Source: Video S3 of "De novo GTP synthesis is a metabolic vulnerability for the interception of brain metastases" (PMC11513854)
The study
The authors grow cell lines from patients' brain metastases (from lung, breast and skin cancers) and test what mycophenolic acid (MPA), an inhibitor of the GTP-synthesis enzyme IMPDH, does to them.

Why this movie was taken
It is part of a wound healing (gap) assay comparing MPA with its vehicle, DMSO. This file is most likely the DMSO control for BT673, a patient-derived melanoma brain-metastasis line; a matching MPA movie exists. Cells were grown as two monolayers separated by a silicone insert; the insert was removed to leave an empty gap, and medium with 2.5% serum was added. Single panel: phase contrast (grey) overlaid with green, SYTOX Green, a nucleic acid stain used to indicate dead cells. Incucyte, 10x objective. Printed clock runs from 0 h to 2 d 8 h 1 min, about 22 distinct frames. Scale bar 400 µm; field 1.29 x 1.28 mm.

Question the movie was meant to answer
What do the cells on each side do with respect to the gap over time, does the gap area change, and is there cell death?

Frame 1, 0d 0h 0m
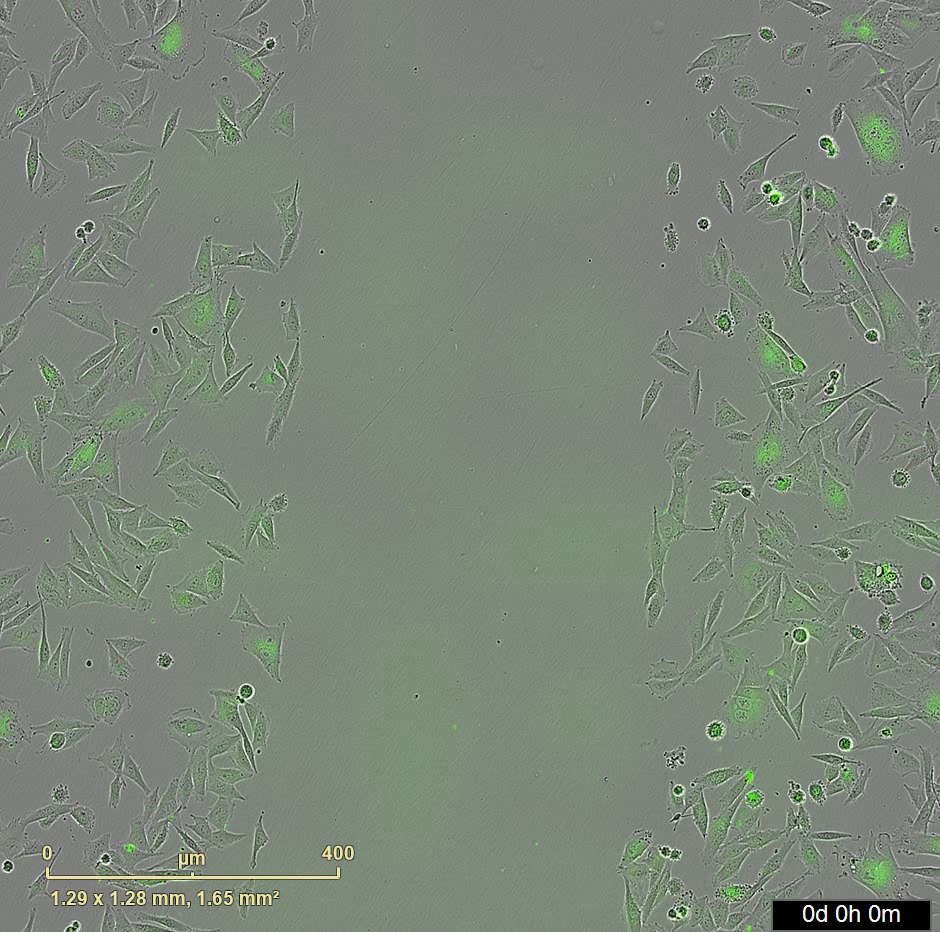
Two populations of brain-metastasis cells, most likely the melanoma line BT673 in DMSO, face each other across about 500 µm of cell-free substrate. The insert kept this strip empty rather than a scratch clearing it, so the border cells have gained free space without being torn. Migrating cells generally enter such space by pushing out actin-driven protrusions, gripping the substrate and pulling the rear forward. Division behind the front can add cells, and 2.5% serum probably slows that without stopping it. Both processes draw on GTP, for Rho-family signalling and for RNA and DNA synthesis, which is why IMPDH inhibition might impair closure; this movie most likely gives the baseline.

At time zero the gap is essentially empty. The cells are spindle-shaped or polygonal, loosely packed with bare substrate between them, so they resemble individually motile mesenchymal-like cells more than a tight epithelial sheet. Many border cells lie along the edge, not yet pointing into the gap. A few very large, flat cells may be polyploid; their diffuse signal while well spread is more likely autofluorescence or weak dye uptake than death. Small, rounded cells with compact, intense SYTOX Green signal are probably dead, a scattered minority at the start. Unstained round cells could be dividing or loosely attached.

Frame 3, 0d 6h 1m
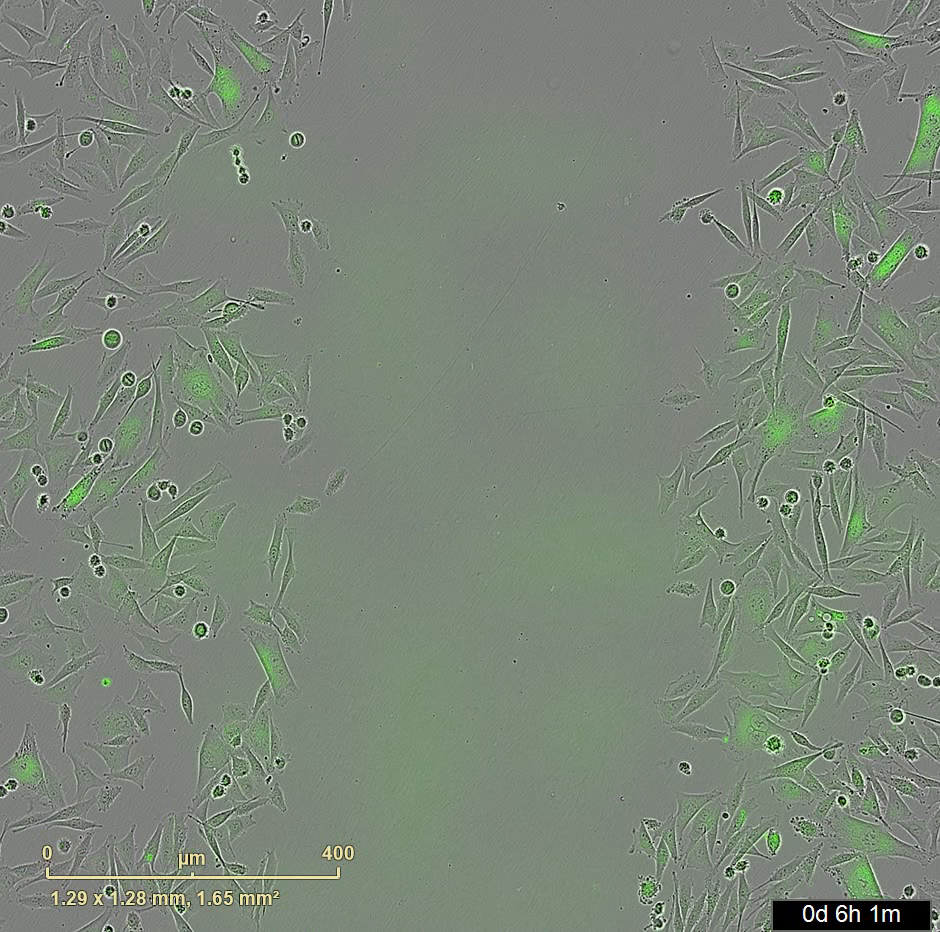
The cells on both sides are dividing and rearranging more than they are advancing, so the gap is still about 500 µm wide after six hours. Behind the fronts, many cells have rounded up without strong SYTOX Green signal. Several carry a dark bar across the middle, most likely chromosomes aligned at metaphase, and others sit as tight pairs that are probably new daughters. This settles part of the earlier uncertainty about unstained round cells and shows that 2.5% serum permits brisk division. The populations look denser, as expected if daughters respread locally, though migration from outside the field could contribute.

The border cells move individually. On one side a spindle-shaped cell has pulled ahead alone, while opposite it some cells that lined the edge have drawn back toward their neighbours, so motility has little net direction yet. Compact SYTOX Green signal stays sparse. The large flat cells keep their diffuse signal while changing shape, which argues that they are alive.

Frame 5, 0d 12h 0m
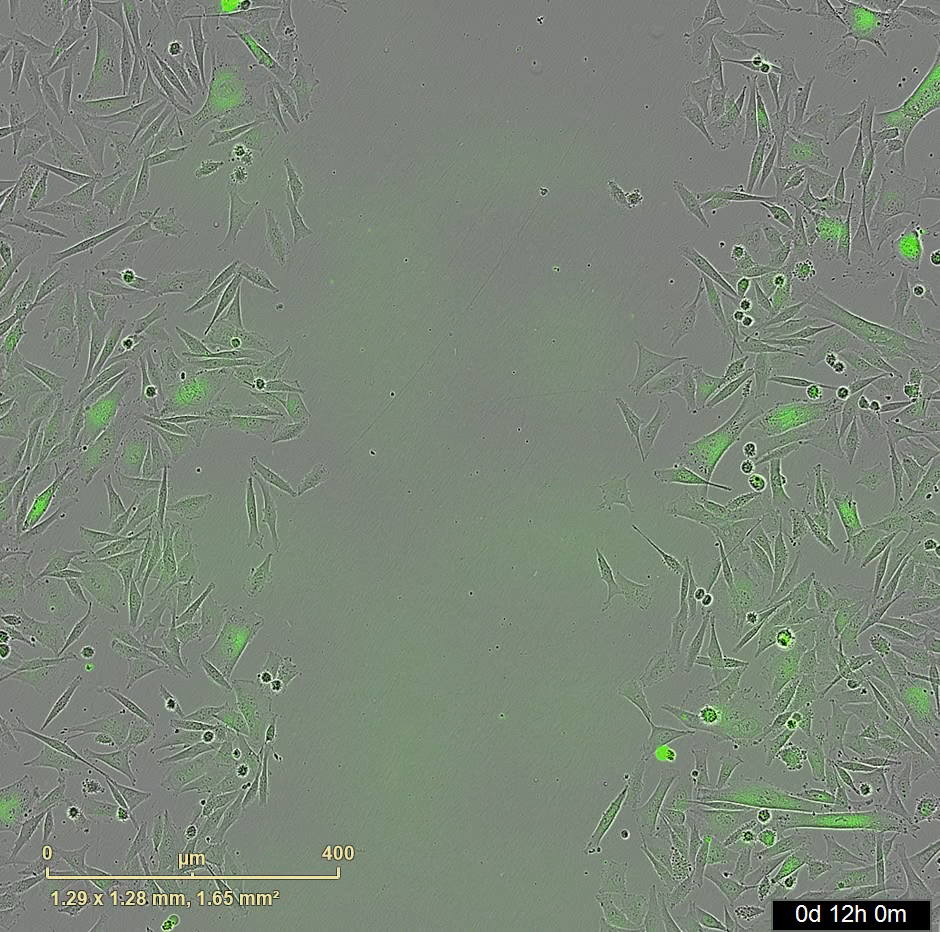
One population has begun to invade the gap while the other has hardly moved, so closure is now underway but lopsided. On the denser side, the border has moved about 50 µm forward on average and 50-80 µm in places, mostly after 8 h, and several spindle-shaped cells now point into the free space. A field shift of about 30 µm does not account for this. The cells go singly or in twos and threes, leaving substrate between them, which fits individual migration. Opposite, the front remains ragged, has gained only about 10 µm, and its lone leader has lost a little ground. The gap has narrowed to about 480 µm on average, and below 400 µm where invaders reach farthest. Crowding probably biases cells outward, since contact with neighbours often suppresses protrusion on the touching side.

Rounded cells and tight pairs persist, and both populations look denser, so division is still supplying cells. Death remains sparse: compact SYTOX Green signal appears at the advancing edge, and one large cell with diffuse signal seems to have contracted into a bright, irregular body. That cell may be dying, so diffuse signal does not guarantee survival, although most of the large cells stay spread.

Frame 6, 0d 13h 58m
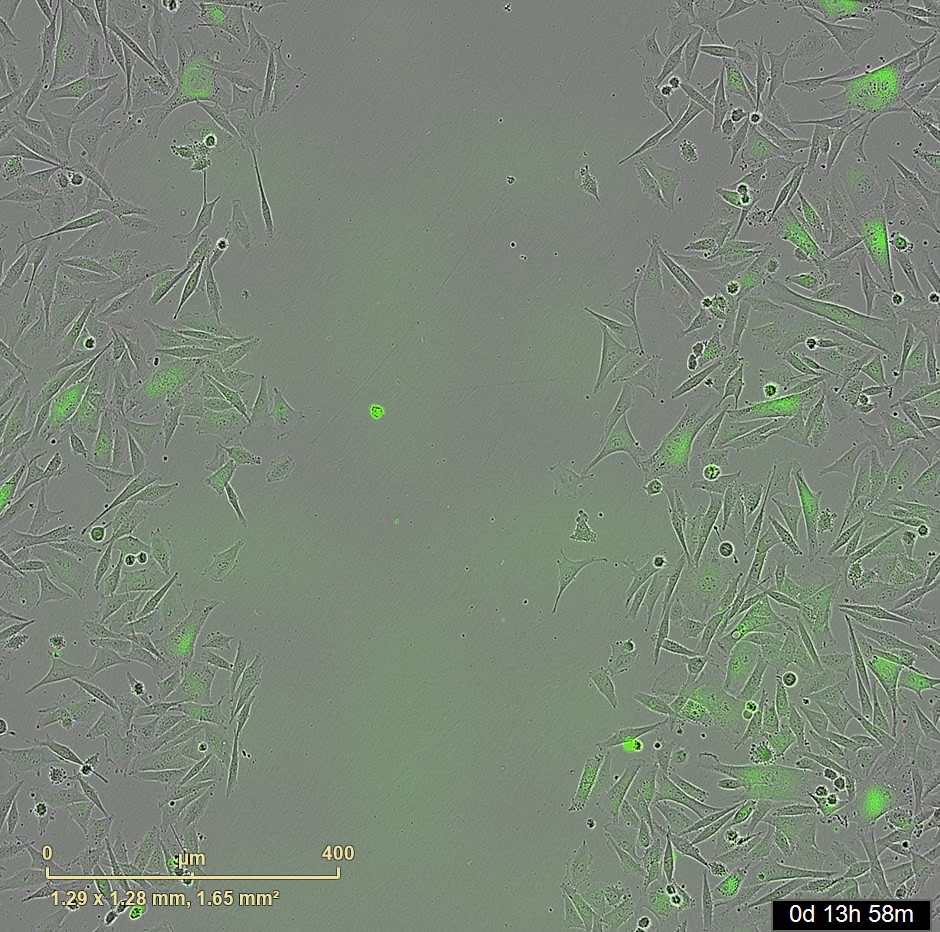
Both populations are still probing the gap, but neither made a large net advance in these two hours. The whole field, including debris stuck to the substrate, has shifted by about 45 µm, which mimics retreat on one side and advance on the other. Allowing for that, most border cells changed shape and orientation more than position. A few gained roughly 20-40 µm, including some on the lagging side, so the gap remains about 460 µm wide on average. Such unsteady motion fits protrusions that form, adhere and often retract before the rear follows. The population that invaded first keeps its lead, about 65 µm of advance since the start against less than 25 µm opposite.

Near the lagging front, a rounded pair has given way to spread cells, probably daughters re-adhering after division. The contracted cell I suspected was dying appears to have respread, with its diffuse signal intact, so it is probably alive. A compact SYTOX Green-positive body newly present in the gap is probably a dead cell that drifted in; compact death signal otherwise remains sparse.

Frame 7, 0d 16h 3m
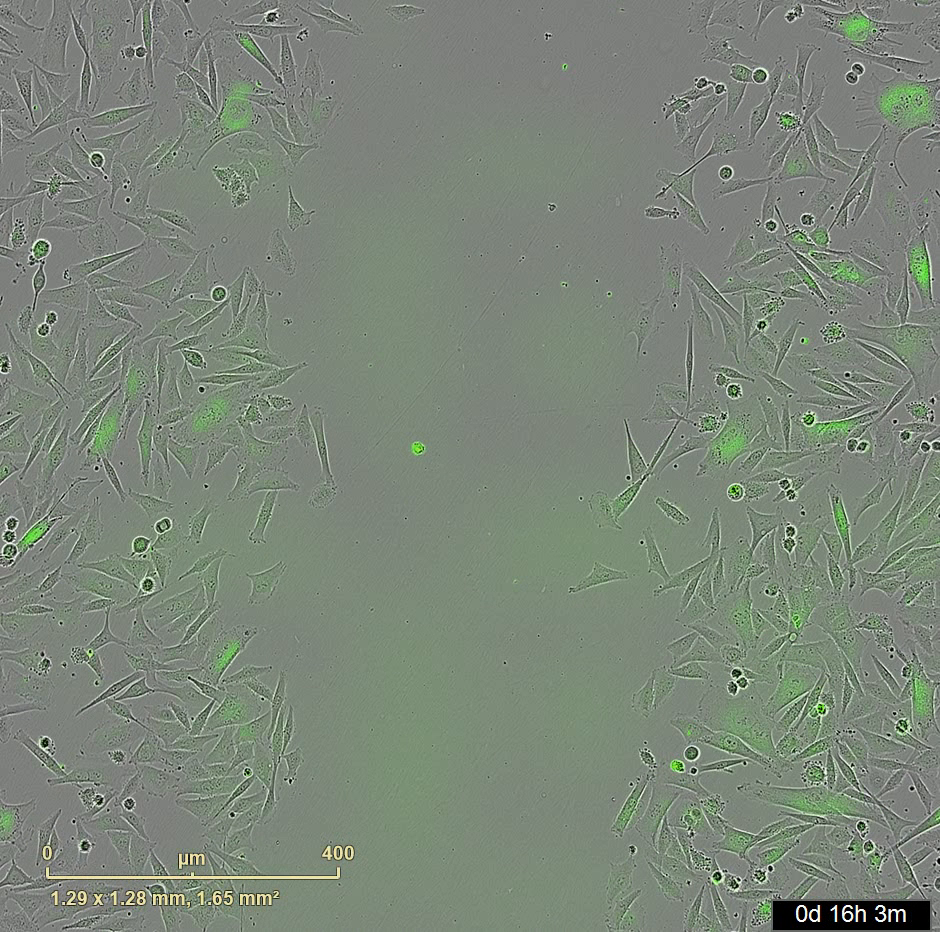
The cells keep reshaping and dividing at both fronts, but the gap hardly closes over these two hours. Debris and persistent cells have all shifted together by roughly 65-70 µm, mimicking advance on one side and retreat on the other. Allowing for that, most border cells lie close to where they were, and the gap remains about 475 µm wide on average. On the side that invaded first, narrow spindle cells now stand where broader cells stood, and one isolated cell has pushed its tip about 35 µm farther, yet that front as a whole has slipped back by about 10 µm. Contact-limited spreading and short-lived adhesions probably explain so much shape change with so little net progress.

Rounded cells and tight pairs persist, so division probably continues. Several rounded cells have beaded, blebbed margins with weak signal; these could be dividing, respreading or beginning to die. Compact SYTOX Green signal remains sparse. The dead body in the gap has stayed nearly fixed to the substrate, while the large cells remain spread with diffuse signal, supporting survival.

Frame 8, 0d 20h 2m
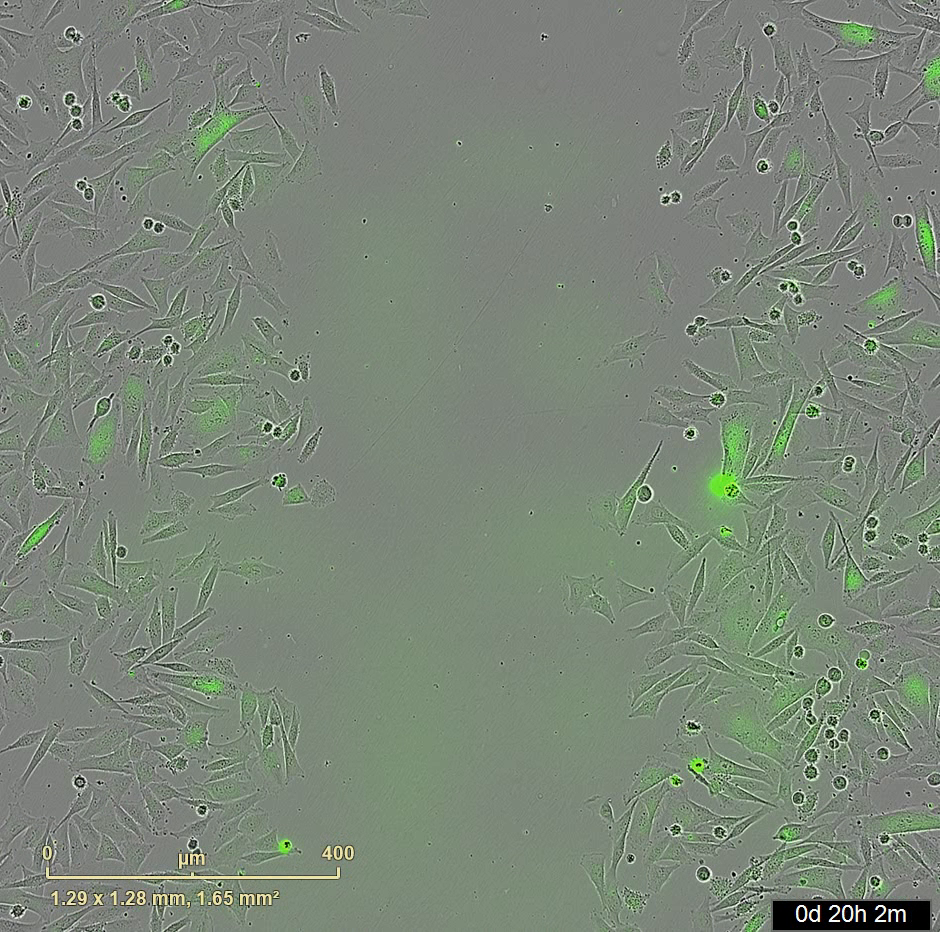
Neither population makes a net advance in these four hours; both fronts stay within about 10 µm of where they were while single cells push out and draw back. The field barely shifted this time, so the standstill is trustworthy. On the side that invaded first, several border cells moved or stretched roughly 15-40 µm forward, including one that now extends broad, multi-tipped protrusions into free space, but others fell back. The gap still averages about 470-480 µm, from under 400 to about 550 µm along its length. The isolated leader on that side has been replaced by two adjoining cells, either its daughters or the leader and a neighbour that caught up, without its foremost tip going farther.

Division continues behind the fronts, where one pair appears to be in cytokinesis and rounded cells have accumulated, though some beaded ones may be dying.

Compact SYTOX Green signal has increased slightly. The brightest sits where a weakly stained rounded cell was; that cell may have lost membrane integrity, or a dead body may have settled there, since its halo suggests material above the focal plane. The dead body in the gap has gone, so it was only loosely attached.

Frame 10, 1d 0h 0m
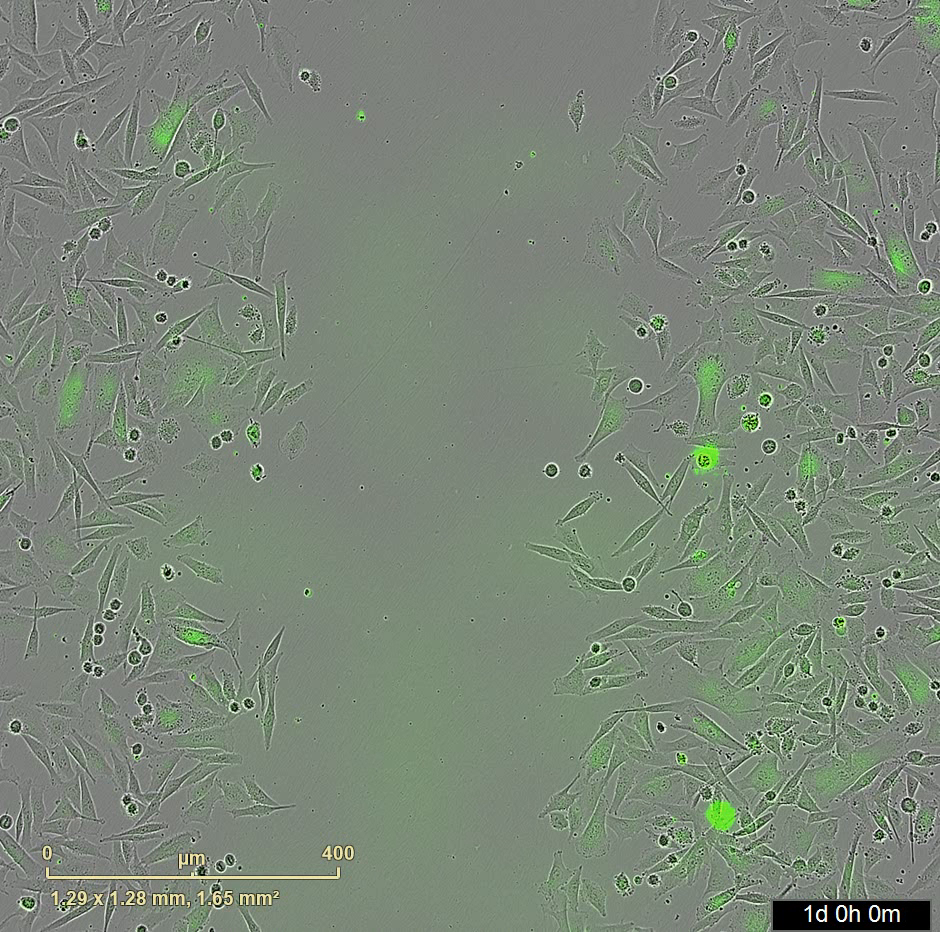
Both populations are closing the gap again, patchily, with the side that invaded first contributing more. Substrate debris shows that the field shifted by about 70 µm, roughly 55 µm of it across the gap; allowing for that, the first-invading front gained about 35 µm on average and the opposite front about 10-30 µm. One isolated cell on the first side probably travelled about 75 µm after rounding up and re-elongating. The leader pair there has become a small cluster, but its foremost tip has barely moved. The gap now spans roughly 350-490 µm, with about three-quarters of its starting area left.

Division probably helps here: rounded cells and pairs appeared along this border mid-interval, some near where spread cells later extended farther out. Daughters respreading toward open substrate would add ground, though neighbours could have crawled there.

The brightest SYTOX Green signal has stayed with its granular rounded body, favouring an attached dead cell over drifting debris. A second large bright body changed position and may be loosely attached. Some beaded, rounded cells behind this front now carry signal, but the number of bright compact bodies has not risen, at about five in the field, so death stays a minority.

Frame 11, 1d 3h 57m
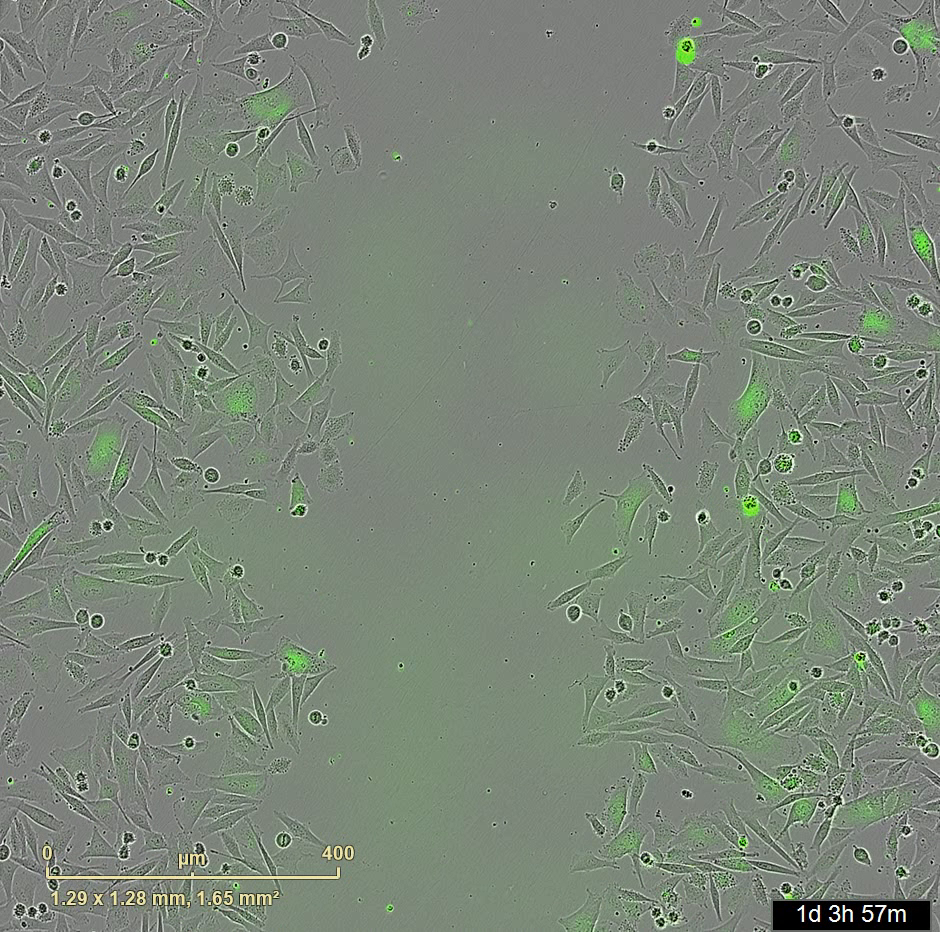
The cells are narrowing the gap slowly, to roughly 330-460 µm, with short local gains and no coordinated advance. Substrate marks show another whole-field shift of about 70 µm; allowing for that, the side that invaded first gained about 20-30 µm on average and the opposite front only 5-15 µm, with much of it standing still. Near the first-invading front, two isolated rounded cells are no longer visible, and two spread cells occupy nearby substrate. They have probably re-adhered, perhaps after division, though neighbours could have crawled there. A rounded pair at the opposite border seems to have respread similarly, which fits division and respreading feeding the edge.

The dead cell with the brightest SYTOX Green signal has stayed put, as have two beaded, stained neighbours. Four hours without dividing or respreading favours death for those two. The second large bright body has left its site, supporting loose attachment. Death therefore persists behind this front, but most cells remain spread and free of compact signal.

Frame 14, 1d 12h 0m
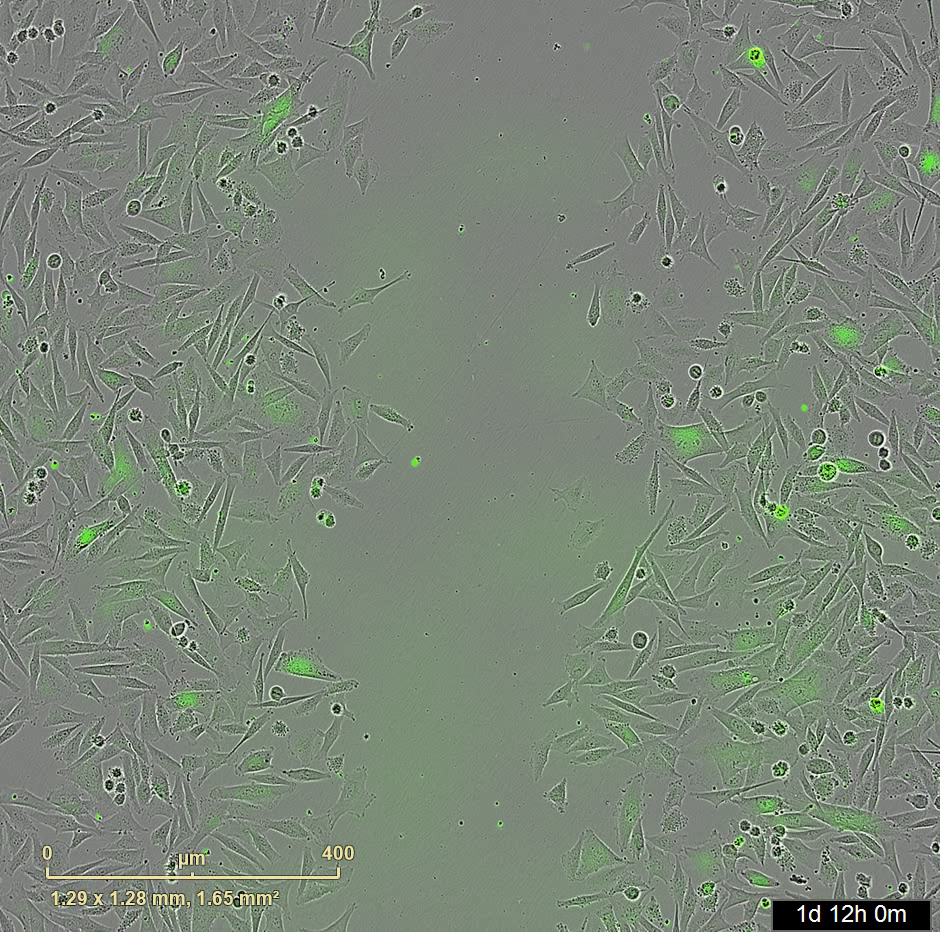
Both populations have now pushed cells into the gap, making this the clearest narrowing so far: it spans roughly 240-380 µm, and the largest gains came after 1d 6h. The field shifted only about 20 µm, so advances of about 40-100 µm at several places on each border are real. Spindle cells lead singly, some detached from their neighbours, while other stretches barely moved. This still fits individual migration; crowding behind the fronts probably sustains it. Rounded pairs seen at one border around 1d 8h have largely given way to spread cells nearby, probably daughters adding to the front.

A large cell with diffuse signal, on the side that invaded first, elongated and then moved about 90-100 µm toward the gap, mostly in the last four hours, strong evidence that it is alive. The brightest dead body stayed near its site, but one stained, beaded neighbour shifted about 50 µm away from the gap, perhaps carried by surrounding cells. A bright body has appeared at the opposite edge, yet compact SYTOX Green signal remains a minority.

